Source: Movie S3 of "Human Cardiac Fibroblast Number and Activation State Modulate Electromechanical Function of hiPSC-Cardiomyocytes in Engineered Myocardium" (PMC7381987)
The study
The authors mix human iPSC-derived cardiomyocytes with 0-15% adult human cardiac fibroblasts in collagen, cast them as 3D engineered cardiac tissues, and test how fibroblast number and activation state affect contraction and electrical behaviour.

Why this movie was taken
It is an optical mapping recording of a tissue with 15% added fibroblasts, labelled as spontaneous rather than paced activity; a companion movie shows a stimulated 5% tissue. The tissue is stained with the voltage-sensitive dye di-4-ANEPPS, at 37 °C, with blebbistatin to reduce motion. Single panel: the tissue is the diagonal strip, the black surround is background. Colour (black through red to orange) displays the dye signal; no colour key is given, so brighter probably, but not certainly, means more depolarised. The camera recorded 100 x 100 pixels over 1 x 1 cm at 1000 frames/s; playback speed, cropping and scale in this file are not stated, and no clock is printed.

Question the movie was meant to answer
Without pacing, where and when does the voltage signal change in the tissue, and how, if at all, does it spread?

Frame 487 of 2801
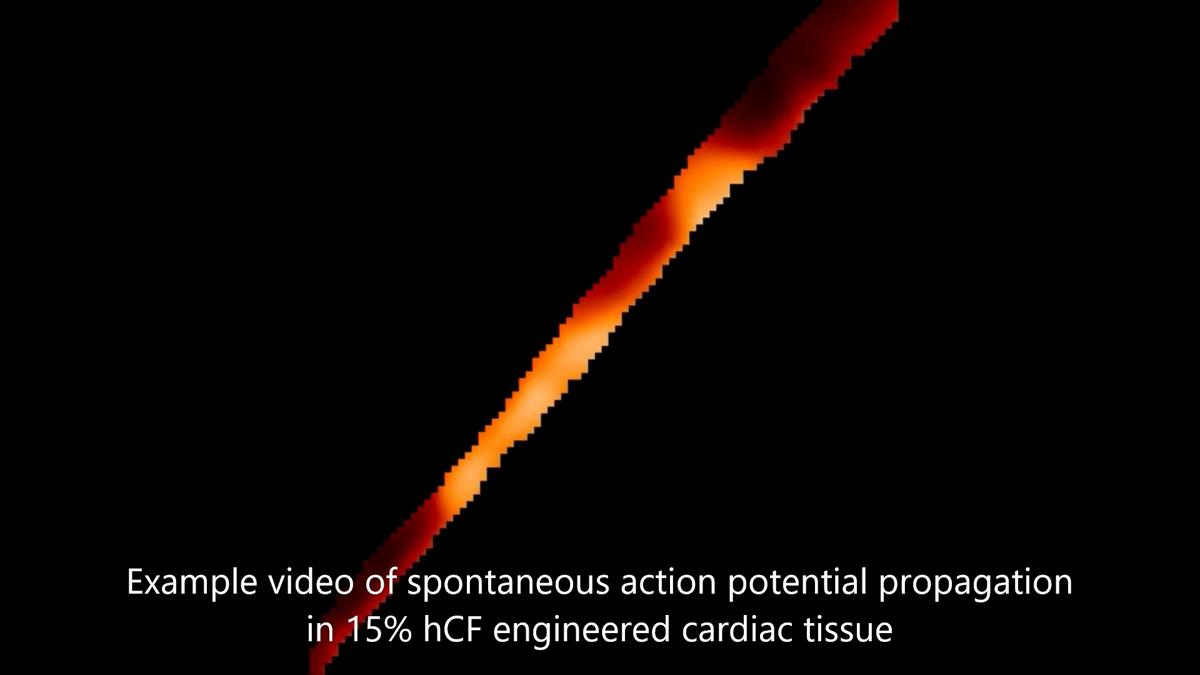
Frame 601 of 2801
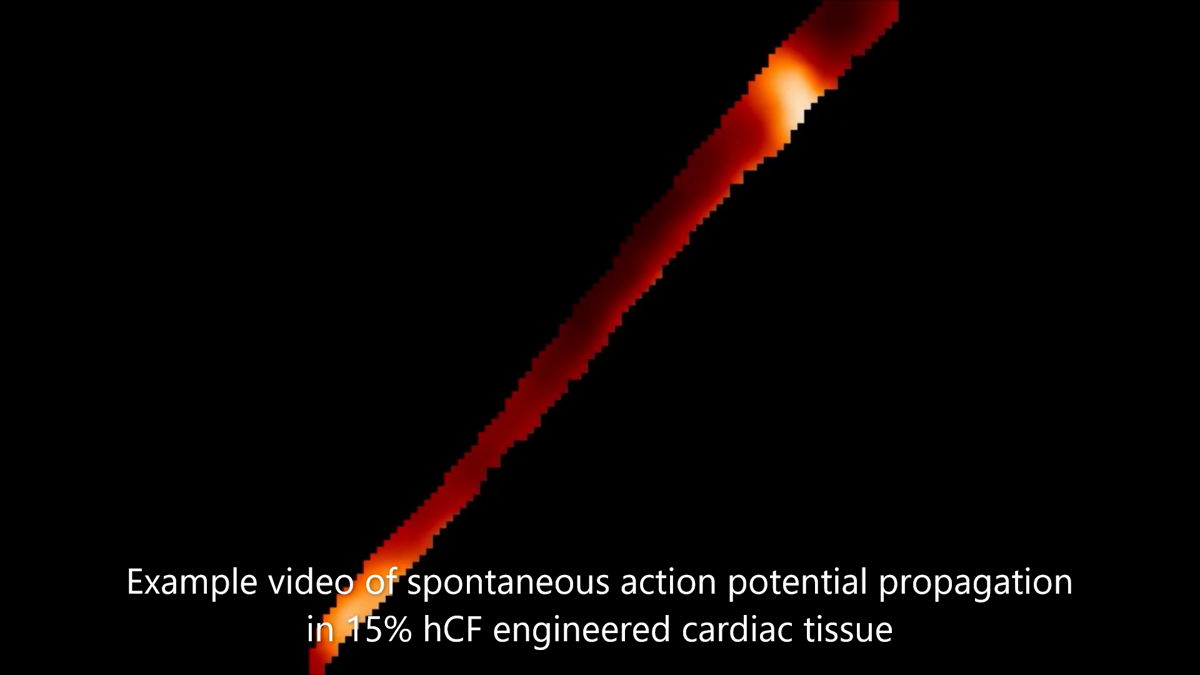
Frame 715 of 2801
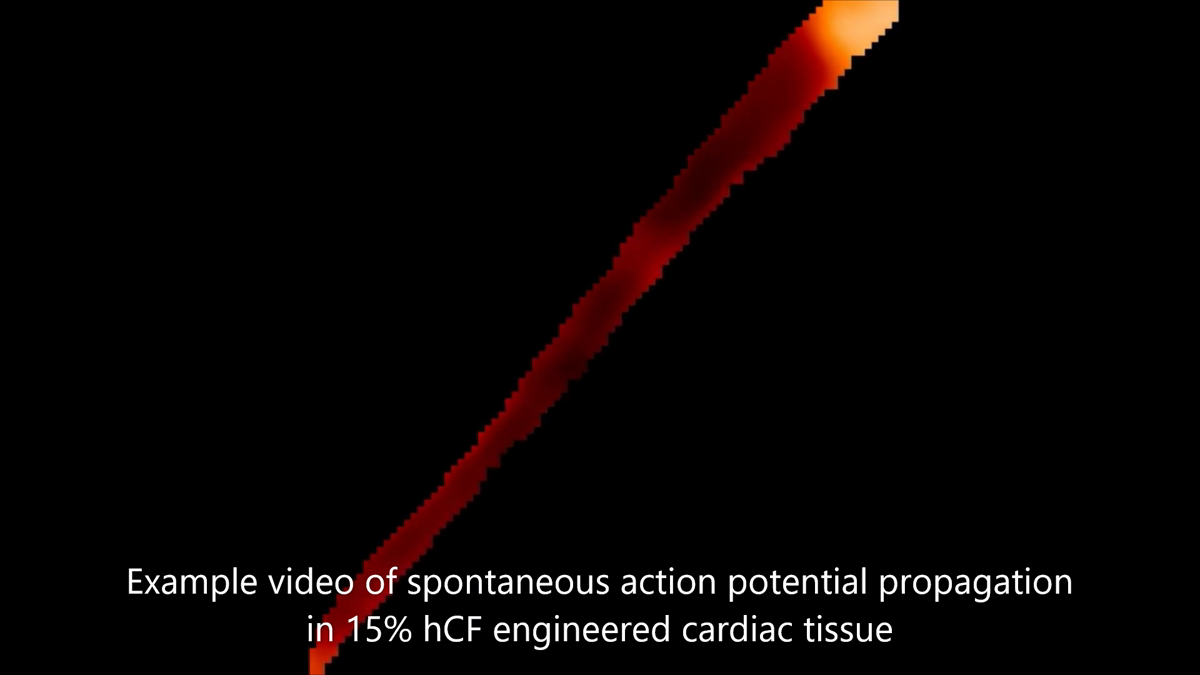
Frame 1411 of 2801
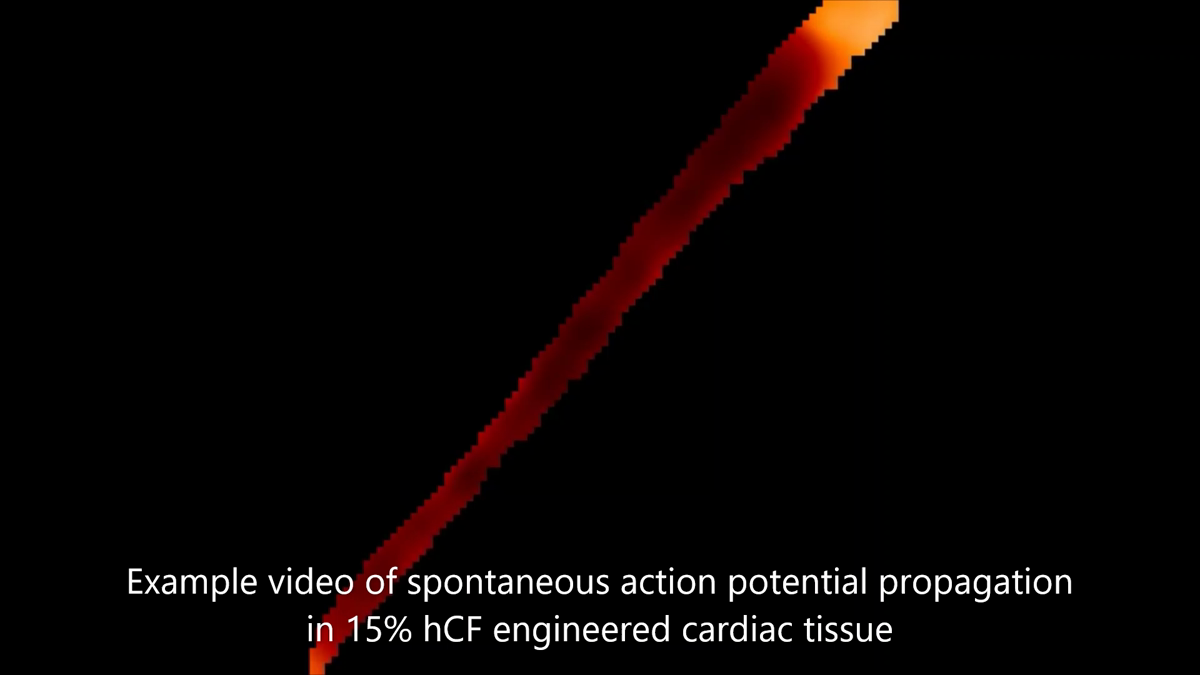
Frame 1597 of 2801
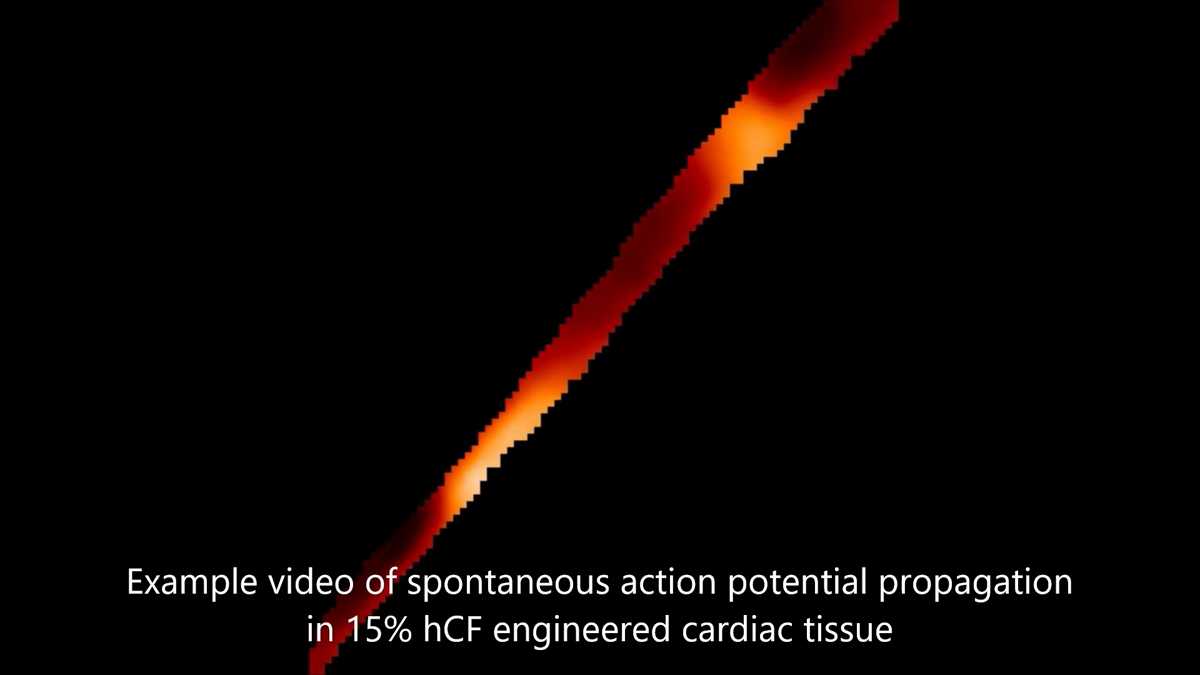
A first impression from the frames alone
The second site drifts earlier each time, as a protected focus with a period just under two pacemaker cycles would. In my notes the site follows the pacemaker by about 78, 74, 69 and 59 frames, always earlier; in frame 2557 its patch is already long although the pacemaker's front has travelled less far than in frame 1918. The recurrence interval is therefore, on average, about 6 frames shorter than two pacemaker cycles. My summary said a freely running focus fits poorly, but that assumed surface waves reset it. A focus with entrance block (parasystole, known from other cardiac work) could ignore the unaided waves, recur at its own near-double period, and produce both the apparent alternation and the drift without true 2:1 conduction. This is inference: four events, uncertain onsets, and a pacemaker that itself varies by about a dozen frames.

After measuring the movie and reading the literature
A second heartbeat site fires progressively earlier
In one lab-grown strip of human heart tissue, a second spot fires on every other beat (4 of 4) and over about two seconds comes roughly 18 thousandths of a second closer to the main pacemaker, but four firings cannot show whether it keeps its own protected clock.

The decisive tests, a premature stimulus near the site or a recording of 10-20 s, cannot be made from this file. What follows is one tissue, eight beats and four second-site firings.

In this strip the leading pacemaker lies a little above the middle and fires about every 348 frames, roughly 348 ms if one frame is 1 ms (inferred). On all four odd beats its wave simply runs down the lower arm. On all four even beats a second site lower down becomes active before its neighbours on either side, and its activity meets the descending wave.

The reader's timing holds. The second site follows the pacemaker by 79, 74, 70 and 61 frames. The slope is about -5.7 frames per firing at all 15 settings and -7.1 to -4.3 when frames are resampled. On odd beats the same tissue is reached at 135-140 frames with no trend. The drift is confined mainly to the part of the tissue that the second site activates. It is not perfectly clean: one edge of the strip is not monotone, and two upper-arm bins also lean negative.

The interpretation is open. A protected clock should recur regularly, but its three intervals are 699, 692 and 683. Onset noise is near 1 frame, so a strictly constant clock does not fit. A clock with several frames of natural jitter, or one that is speeding up, still does. No protection is visible either: odd waves cross the site at full amplitude and without delay, though a small or deep protected nest could escape the camera. A focus modulated by each passing wave is my leading account, at about 40%. Its support is thin: a better fit with two degrees of freedom, and matching interval order that fails on one edge. Bigeminal firing coupled to the preceding wave and a hidden 2:1 path remain possible. A focus simply reset by every wave is unlikely, since it waits over 410 frames after its own beat but only about 280 after an odd wave (inference).

The paper plots the phenomenon. Fig 4j stars both sites, the lower on three alternate beats, and the notch deepens by eye. The text calls it ectopic activity from multiple sites and I found no mention of alternation, drift or mechanism. The nearest opened paper, PMC12900431, describes stem-cell heart cells as resettable oscillators and models modulated parasystole with 2:1 and higher locking. What is left as new is a measured drift of one site in one tissue: real, small, and of a known kind.

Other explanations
(1) Protected focus with its own near-double period (the reader's reading), about 17%.
For: it would give both the 2:1 pattern and the drift; mean period 691 < 697.
Against: intervals are not constant (699, 692, 683; they shrink in 98% of frame subsets). With measured onset SD ~1.1 a strictly constant clock does not fit (p=0.0004 even for SD 2, p=0.014 for SD 2.7). A noisy or accelerating clock survives (p=0.14 for total SD 4). Odd waves cross the site at full amplitude (bin 64: 0.93-0.99 odd, 0.91-0.93 even) without delay, so no entrance block is seen; a hidden protected nest is not excluded.

(2) Bigeminy: triggered, reflected or re-entrant firing coupled to the preceding odd wave, about 22%.
For: local long-short rhythm, 410/288/416/276/412/271.
Against: coupling 286, 288, 276, 271 is not fixed (residual 8.1; 4.4 with drift). Coupling may legitimately vary, so this is weak.

(3) 2:1 conduction from the pacemaker by a hidden or deep path with shortening delay, about 16%.
For: 2:1 ratio; latency can vary.
Against: it must outrun the surface wave by ~55-75 frames. No foot on odd beats (<=0.011 at lags 60-80); a deep foot could be invisible.

(4) Simple focus reset by every wave with a fixed escape time, <5%: silent for 410-416 after its own firing but fires 271-288 after odd waves (inference).

(5) Measurement artefact of the drift, <3%.

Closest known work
Nearest opened: PMC12900431, phase resetting in hiPSC-CM spheroids plus a modulated-parasystole model with conduction delay and 2:1, 3:1 and 11:5 locking fitted to patient Holter data. Same: two competing oscillators, bigeminy, near-2:1. Differs: single spheroids stimulated by light and ECGs, not two sites mapped in one strip. Left as new: only the measured beat-by-beat drift of a second site in one fibroblast-rich tissue.

PMC7381987 (opened; source): same recording, sites starred, timing not analysed.

PMC4452796 (opened in passages): multifocal activity and interacting sites ~6 mm apart in rat monolayers; no drifting every-other-beat site in the passages read.

PMC10480244 (passages): human myofibroblasts raise the arrhythmic potential of hiPSC-CMs; no two-site phase analysis in those passages.

PMC13710728 (passages): engineered heart tissue with triggered beats and rotors under drug or injury conditions.

Not opened, search text only: PMC12666964 and PMC11987139 (clinical parasystole), PMC10692837 (bigeminal fusion mimicking parasystole or 2:1 block).

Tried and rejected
- Threshold or smoothing artefact: rejected, 15 of 15 settings and frame subsets agree.
- Whole-tissue slowing: rejected, 4 of 4 odd beats show no trend and the segment above the collision is flat.
- Alternating pacemaker cycle: rejected.
- Repeated frames: none found.
- Subthreshold event at the site on odd beats: none seen; the same traces do show the even-beat firings.
- Per-pixel activation map: noisy edge pixels gave false early times, so bin means were used.
- Strictly constant clock: does not fit at the measured onset noise; a jittering clock is not rejected.
- S2 as control: not fair (paced, two beats). S1 not decodable.

